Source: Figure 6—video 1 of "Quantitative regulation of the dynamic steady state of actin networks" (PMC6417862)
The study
The authors rebuild branched, lamellipodium-like actin networks from purified proteins (no cells). Laser-printed patterns coated with an Arp2/3 activator (human WASp-pVCA) start network growth in a thin chamber containing actin, profilin, Arp2/3 complex and capping protein. They test how actin density, network width and ADF/Cofilin (yeast cofilin) affect the networks, using experiments and modelling.

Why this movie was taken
It is part of the work on heterogeneous networks, whose actin density varies along the leading edge. Each pattern has a low-density zone in the middle, with medium- and high-density zones on both sides; denser spots give denser actin. Left column: no ADF/Cofilin, greyscale (presumably actin fluorescence). Right column: 200 nM ADF/Cofilin, with actin in red (Alexa-568) and ADF/Cofilin in green (Alexa-488). The two rows are not explained; probably two example networks per condition. Widefield fluorescence, 20x objective. Printed clock 0 to 58 min, about 1 min per distinct frame; what 0 min marks is not stated. Scale bar 15 µm.

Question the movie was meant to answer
How do the growth and shape of a network with zones of different density compare with and without ADF/Cofilin?

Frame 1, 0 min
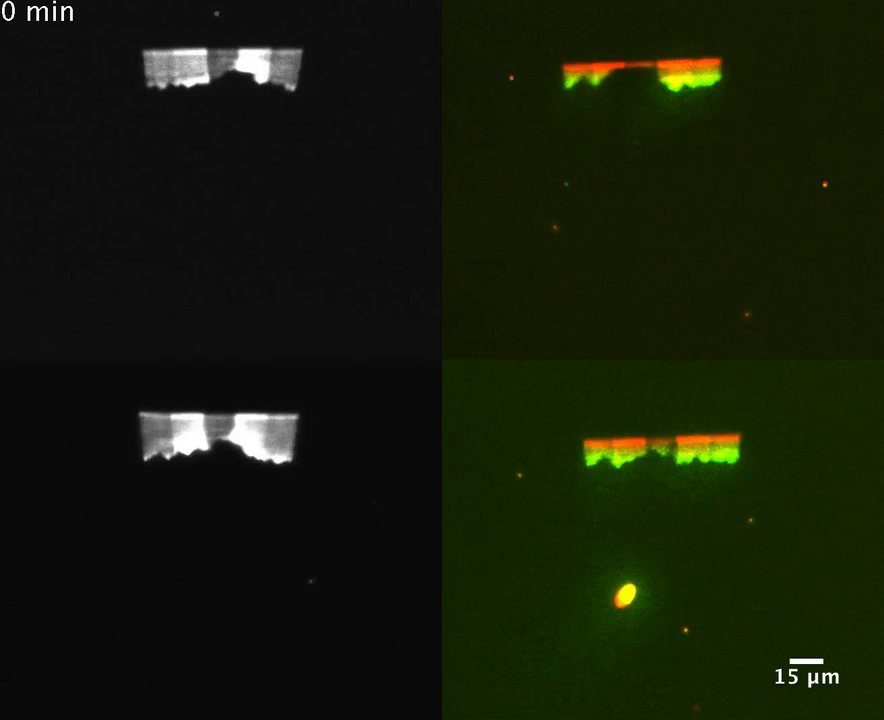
These are branched actin networks rebuilt without cells, resembling a lamellipodium stripped to its core. The pVCA on each printed bar activates Arp2/3 complex, which branches new filaments off existing ones. Profilin-actin elongates their barbed ends against the bar until capping protein stops them, so the newest actin lies at the bar and older actin is pushed rearward. Known biochemistry adds a clock: subunits hydrolyse ATP and release phosphate as they age, and ADF/Cofilin prefers the resulting ADP-actin, where it promotes severing and debranching. The test is whether zones of unequal density, which are mechanically linked, grow together, and whether ADF/Cofilin changes that.

Growth is already under way at 0 min. Without ADF/Cofilin, networks extend roughly 15–20 µm from the bar, with bright dense zones flanking a dimmer, shorter centre, so the sparse zone presumably started later or grew more slowly. With ADF/Cofilin, networks reach only about 10–13 µm. Actin dominates at the bar and ADF/Cofilin toward the rear, as expected if it loads onto aged filaments. The sparse centre is just a thin actin strip in the upper example, but a faint, ADF/Cofilin-bearing network in the lower. One frame cannot separate disassembly from slow or late growth there.

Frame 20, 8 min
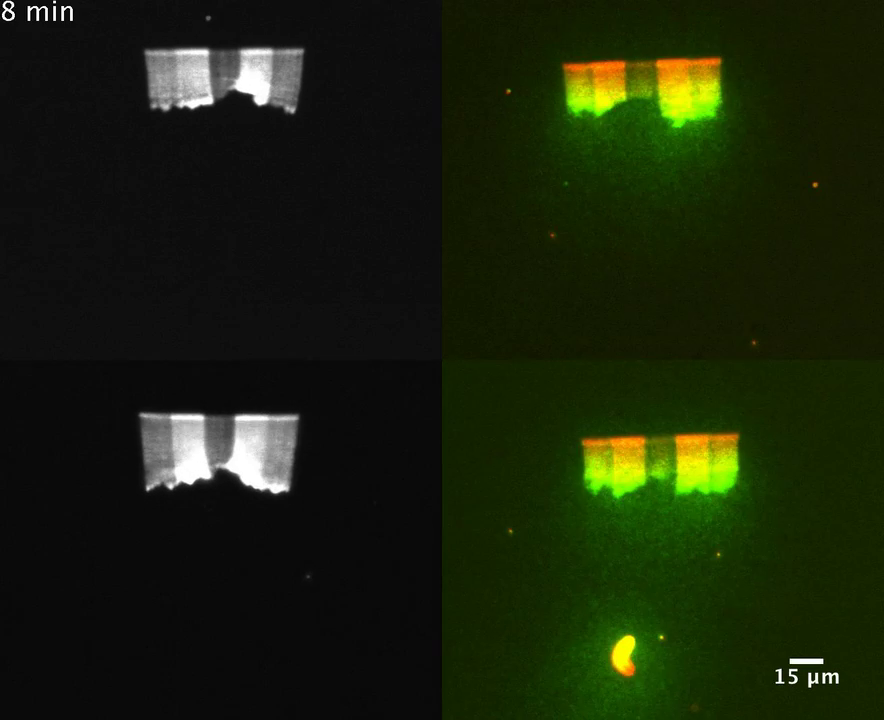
All four networks are still assembling at the bar faster than they lose actin at the rear, and the sparse and dense zones advance nearly together. Without ADF/Cofilin, flanks and centre each gain about 9–13 µm, so the rear notch is carried backward almost unchanged. The sparse centre therefore mainly started late rather than growing slowly, which fits mechanical coupling through shared filaments, though similar intrinsic speeds would look the same.

With ADF/Cofilin the gain is comparable, roughly 12–15 µm in the flanks, so 200 nM is not yet stopping net growth, and the shorter networks at 0 min may simply have been younger. In the upper example the bare strip has become a dim central network, which favours a late start over disassembly there.

ADF/Cofilin now overlaps actin closer to the bar and remains strongest over the oldest actin. A haze of it builds behind the rear, probably partly severed fragments diffusing away, though widefield blur contributes.

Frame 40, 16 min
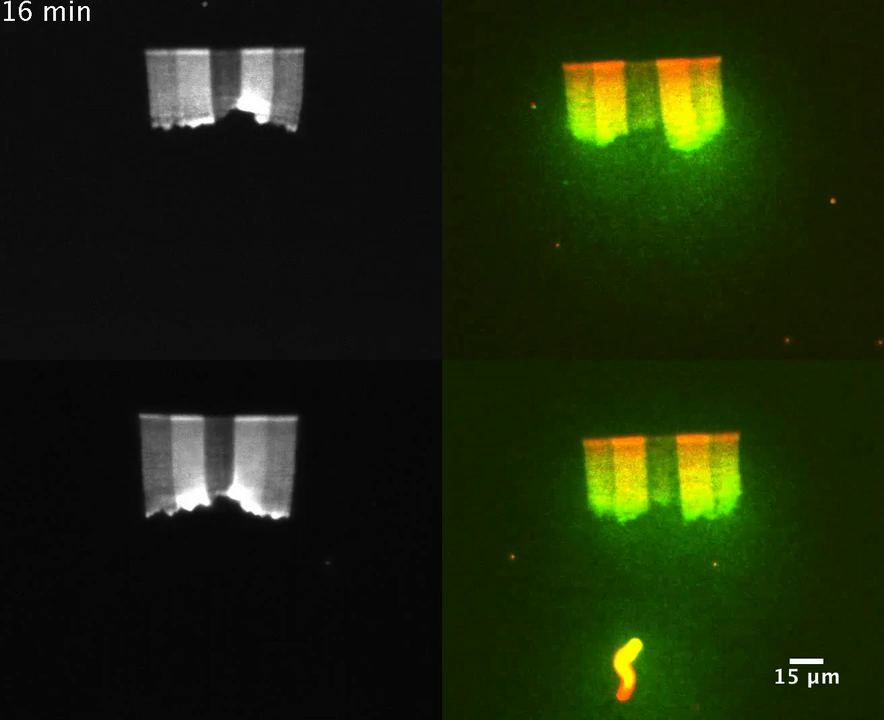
All four networks keep assembling at the bar, and the clearest effect of ADF/Cofilin is on composition, not yet on length or connectivity. Without it, the rear advances about 9–13 µm with its jagged contour and central notch nearly intact, so old actin is transported rearward with little visible loss. Sparse and dense zones still move almost together, consistent with mechanical coupling.

With ADF/Cofilin, the flanks lengthen a similar 11–15 µm, but the upper network's rear is becoming rounded and diffuse. Its sparse centre now reaches about 30 µm and keeps an even actin signal, roughly a third of the dense zones', much as without ADF/Cofilin. Its faintness therefore reflects sparse activator rather than thinning so far. The outer medium-density zones show more ADF/Cofilin relative to actin than the dense zones, where actin still dominates well behind the bar. Dense networks probably offer more binding sites than the local ADF/Cofilin supply can fill, though differing intensities in the merged display limit that comparison.

A detached actin body below the lower network also elongates, with an actin-rich end and an ADF/Cofilin-decorated remainder, perhaps a tail growing from stray activator.

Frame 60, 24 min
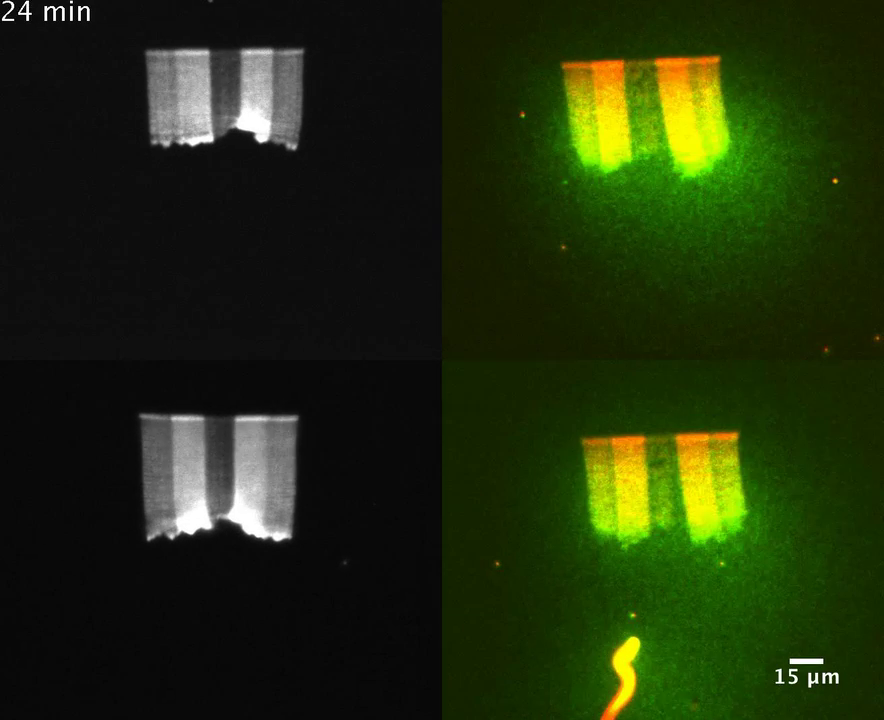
Assembly at the bar still outpaces loss in all four networks, and with ADF/Cofilin only the rear margins look eroded. Without it, the flanks gain about 8–11 µm, and the jagged, bright rear and its notch ride backward almost unchanged, so aged branches persist and the zones stay coupled.

With ADF/Cofilin, flanks gain a similar 10–12 µm while their originally toothed rears smooth and blur, probably as severing and debranching remove the oldest filaments. The sparse centre keeps pace: in the upper network it extends from roughly 30 to 40 µm, still ends in a recognisable edge and is only slightly mottled, so it probably still bridges the flanks. It lacks the bright rear seen without ADF/Cofilin, although that may reflect a different starting state. The upper network also skews sideways toward its rear, perhaps because it is more compliant, though drifting debris makes chamber flow a possible cause.

The strongly decorated rear band is less prominent, and dense zones remain actin-rich farther back. This fits loss of the oldest actin plus local ADF/Cofilin depletion, though display saturation limits that reading.

The detached tail lengthens as its actin-rich end moves out of view and its older end stays put, supporting propulsion from stray activator.

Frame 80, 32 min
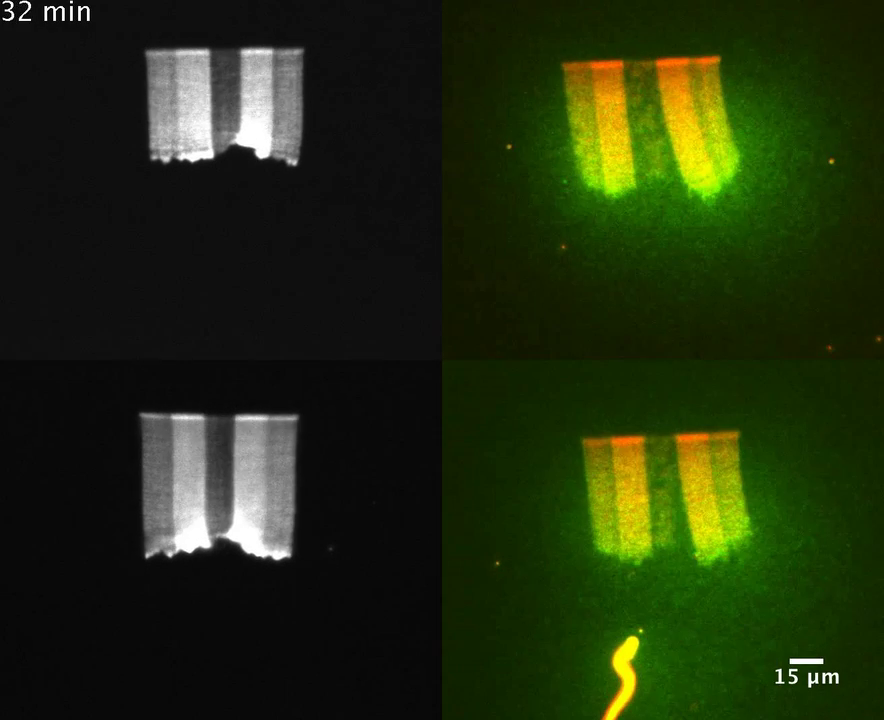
ADF/Cofilin is now breaking up the sparse centre, and the dense flanks begin to part, although assembly at the bar still exceeds loss. The centre becomes mottled, and its older actin no longer brightens toward the rear as it does without ADF/Cofilin. Severing and debranching probably leave it too few intact filaments and branches to hold the flanks firmly. In the upper network the flanks gain about 11–12 µm while their rears lean sideways and spread, and the gap between them widens from roughly 23 to 27 µm. The lower network lengthens by about 9–10 µm and spreads less.

ADF/Cofilin signal falls relative to actin through most of both networks and stays strongest at the rear, most clearly in the upper one. Growing actin is probably diluting a limited ADF/Cofilin supply, which would spare the dense zones, though bleaching of its dye could contribute.

Without ADF/Cofilin, the flanks gain about 7–9 µm, slightly less than before, and freshly assembled actin is dimmer than the older actin behind it. Both could follow if soluble components are running down. Their sides stay nearly parallel and the bright notched rear moves back intact, so the sparse zone remains mechanically continuous with its neighbours.

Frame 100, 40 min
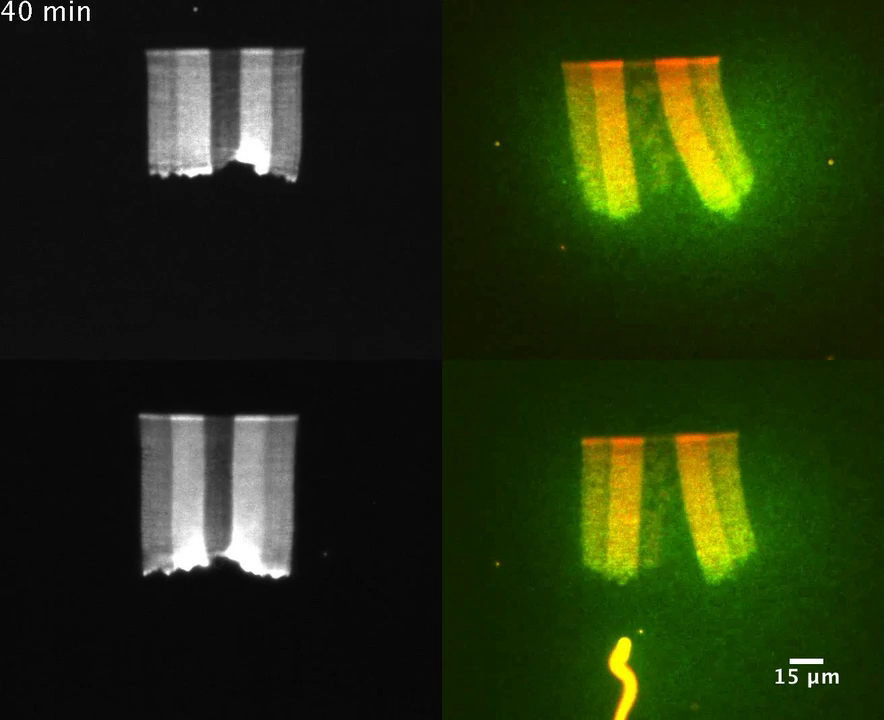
ADF/Cofilin is now mechanically uncoupling the zones, because the sparse centre loses old actin faster than it lengthens. In both ADF/Cofilin networks the flanks gain roughly 8–11 µm, while the gap between their rears widens from about 23–27 µm to 34 µm; at the bar it stays near 15 µm. The upper sparse centre gains only about 5 µm and ends well short of the flank rears, so severing and debranching there presumably come close to matching its assembly. In the lower network the sparse actin has parted from one flank along its rear half and stays against the other.

There, one flank gradually swings back almost perpendicular to the bar while the other bends farther away. Drift alone would carry both the same way, so the flanks are probably losing the bridge that held them together. Unequal growth could add to the outward bending: in related reconstituted networks, zones with fewer activator spots grew more slowly and the network turned toward them [PMC5608943].

Without ADF/Cofilin, the networks gain about 7–8 µm, similar to the previous interval but slower than at the start, with the sparse bridge continuous, the sides parallel and the bright rear intact.

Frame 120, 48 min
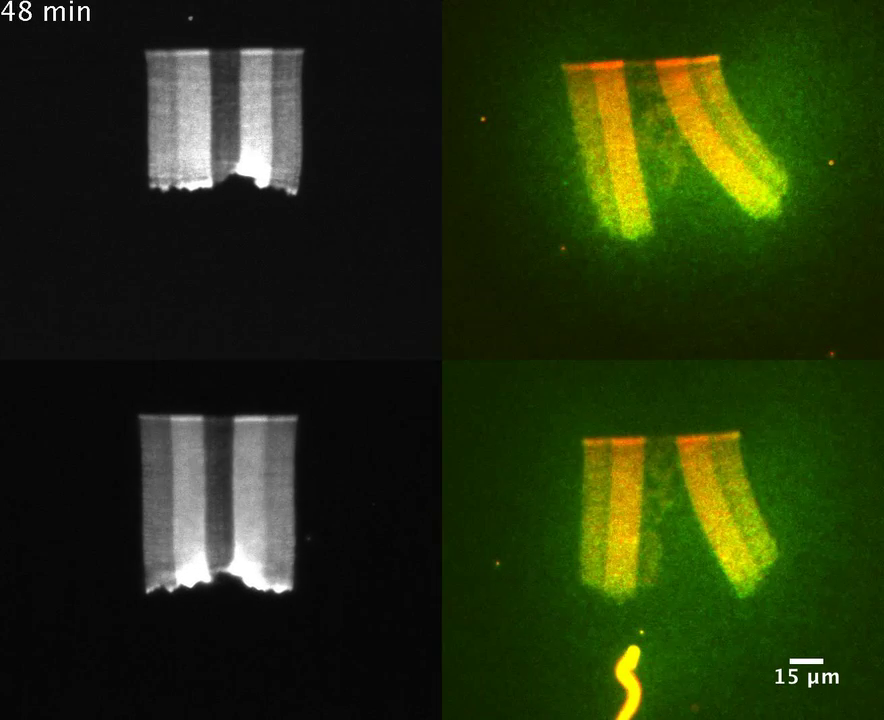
The two ADF/Cofilin networks now behave as pairs of separate flexible flanks, while assembly at the bar still adds about 8–10 µm of actin. The rear gap widens from about 34 µm to 49 µm, with the flanks' bar ends fixed. Midway, the flanks of both networks sway together one way, then swing back, most of them beyond where they began. This points to a shared external push such as chamber flow, so part of the swing read at 40 min as release from the bridge was probably flow.

Shared sway alone does not explain the growing divergence, which suggests the bridge no longer holds the flanks. In the lower network, a faint strip of sparse actin moves with one dense flank and is now separated from the sparse actin nearer the bar, as if the weakened bridge had torn across and along its far side. In the upper network the sparse centre hardly lengthens, holding near 55–60 µm while its flanks pass 80 µm. Assembly there is probably nearly balanced by ADF/Cofilin severing and debranching.

Without ADF/Cofilin, networks gain about 6–8 µm, a little less than before and consistent with depletion of soluble components, and the sparse zone stays continuous and the flanks parallel. Whether they face equal flow is unknown.

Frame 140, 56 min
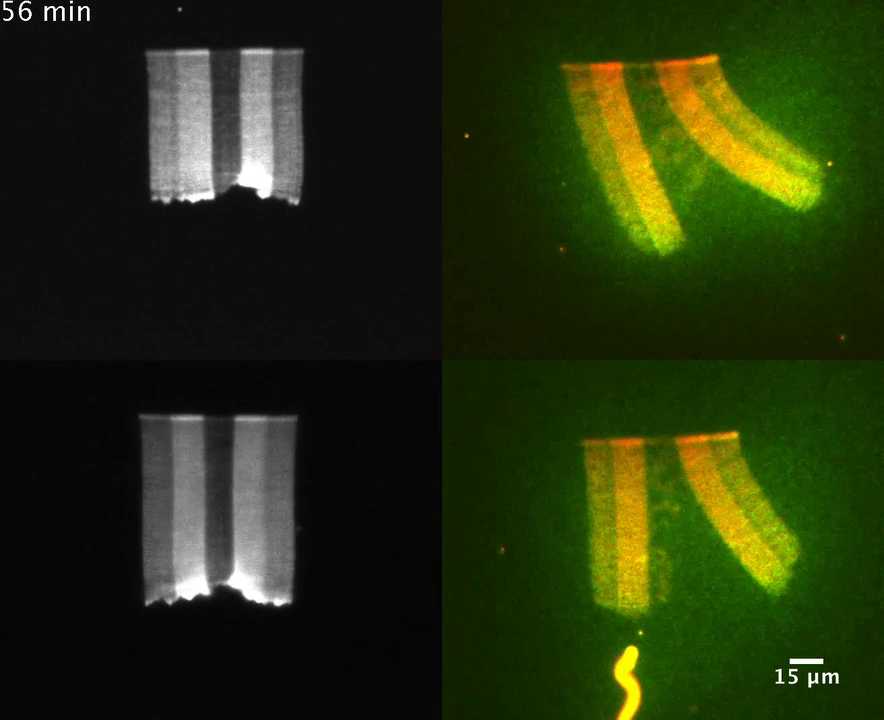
The ADF/Cofilin networks now hold together only where actin is dense enough. Each flank bends as one piece with its dense and medium zones still joined, while the patchy sparse centre no longer restrains it. The rear gap widens from roughly 49 to 57 µm with the bar ends fixed, and the upper sparse centre still stops near 55–60 µm while its flanks pass 90 µm.

Most of this bending is a step between 50 and 52 min, when all four flanks in both networks swing the same way, and they then roughly hold their new positions. The two flanks of each network move by different amounts at their rears, which an intact bridge should resist. The synchrony suggests a shared external force. Nearby specks do not jump with the flanks, so flow remains unproven, and several of them never move and are probably stuck to the surface.

Despite rear erosion, the upper flanks lengthen about 11 µm, against only 5–6 µm without ADF/Cofilin; the lower flanks gain about 6–8 µm, barely more. The slowing without ADF/Cofilin fits depletion of soluble components as actin stays locked in stable networks; ADF/Cofilin may return some subunits for reuse, though recycling is not visible here. Without it, the sparse zone stays continuous and the bright rear intact.

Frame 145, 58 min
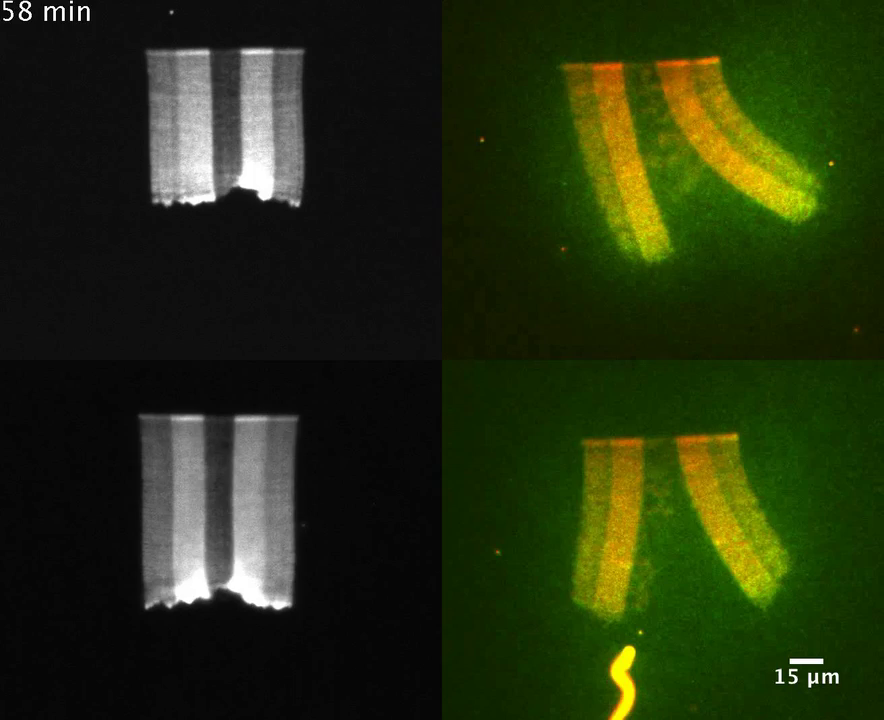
The ADF/Cofilin networks end as pairs of flexible flanks that can move without a restraining bridge, while assembly at the bar continues. All four flanks swing back the same way by about 5–9 µm at their rears, again pointing to a shared force. Free specks in the upper field drift the other way, so simple uniform flow is a poor explanation. In the lower network one flank passes the perpendicular, and the rear gap of both networks widens from about 57 to 61 µm. The faint sparse strip follows its dense neighbour, supporting a tear on its far side.

Without ADF/Cofilin, the networks gain only about 1–2 µm and keep their bridge, parallel sides and bright rear. Across the movie, then, the zones can advance together in both conditions, but ADF/Cofilin selectively weakens the sparse actin, probably by severing and debranching, until denser zones separate and bend. The upper sparse centre stopped lengthening near 55–60 µm, so assembly there is about balanced by loss, while no flank reached a steady length. The dense flanks survive with less ADF/Cofilin per actin, consistent with local depletion.

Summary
PVCA on each bar activates Arp2/3 complex, and branching with profilin-actin elongation builds actin at the bar while older network is pushed rearward. All four networks were already growing at 0 min. Without ADF/Cofilin, flanks lengthened from about 15–21 to 68–88 µm by 58 min, keeping parallel sides, a continuous sparse centre and a bright notched rear, so aged actin was largely retained.

With ADF/Cofilin, flanks lengthened from about 10–12 to 81–94 µm. ADF/Cofilin decorated mainly older actin at 0 min, as expected if it prefers aged ADP-actin. The sparse centre extended with the flanks until about 24 min, became mottled by 26–32 min, then fell behind. In the upper example it stopped lengthening near 55–60 µm from about 40 min; in the lower it tore, leaving a strip attached to one flank. The flanks parted from about 32 min, and by 58 min their rears were about 61 µm apart while their bar ends stayed fixed. Severing and debranching probably removed the sparse bridge, leaving dense flanks free to bend. No flank reached a steady length.

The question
The movie answers partly. Sparse and dense zones can advance together in both conditions, consistent with mechanical coupling (0–24 min). Without ADF/Cofilin they stay joined and the overall shape is preserved throughout (16, 32, 48 and 58 min). With it, flank growth continues, but the sparse zone fragments selectively and approaches a balance of assembly and loss in one example, while the denser zones separate, diverge and bend (32, 48 and 58 min). The shape difference is clear and appears in both examples.

The growth comparison is weaker: networks may differ in age, and only two are shown per condition. Compared at the same length, the lower pair grows at similar speeds with and without ADF/Cofilin; only the upper pair clearly differs. Severing is inferred, coupling forces are not measured, and an external force contributes to the swaying.

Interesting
1. *Growth slows in both conditions, less so with ADF/Cofilin late on (about 4–8 µm versus 9–13 µm from 48 to 58 min), mainly in the upper example.* Newly assembled actin also becomes dimmer while older actin behind it stays bright, which fits depletion of soluble components, though loss of label from the pool could contribute. ADF/Cofilin may return subunits from old network. Low confidence with two examples. Test: vary the actin supply, or photoactivate labelled rear actin and look for its reuse at the bar.

2. *ADF/Cofilin signal falls relative to actin in the flanks as they grow, and is always lower in dense than in medium zones.* Growing networks may outstrip local ADF/Cofilin supply, protecting dense actin. Moderate confidence, since bleaching and display scaling could contribute. Test: calibrated ratio imaging with reduced exposure, at several ADF/Cofilin doses and network widths.

3. *Separated flanks bend as joined dense-plus-medium units, and all four sway in step, including a jump at 50–52 min.* An external push probably drives the sway. In another movie of this study, some 15 µm-wide networks bend strongly without ADF/Cofilin while wide ones stay straight, so simply becoming narrower may make the flanks bendable; softening by ADF/Cofilin is not required. Unequal growth may add outward curvature [PMC5608943]. High confidence that the bridge was lost, low for the driving force. Test: track beads to map flow, apply known flow to both conditions, and laser-cut the sparse bridge without ADF/Cofilin.

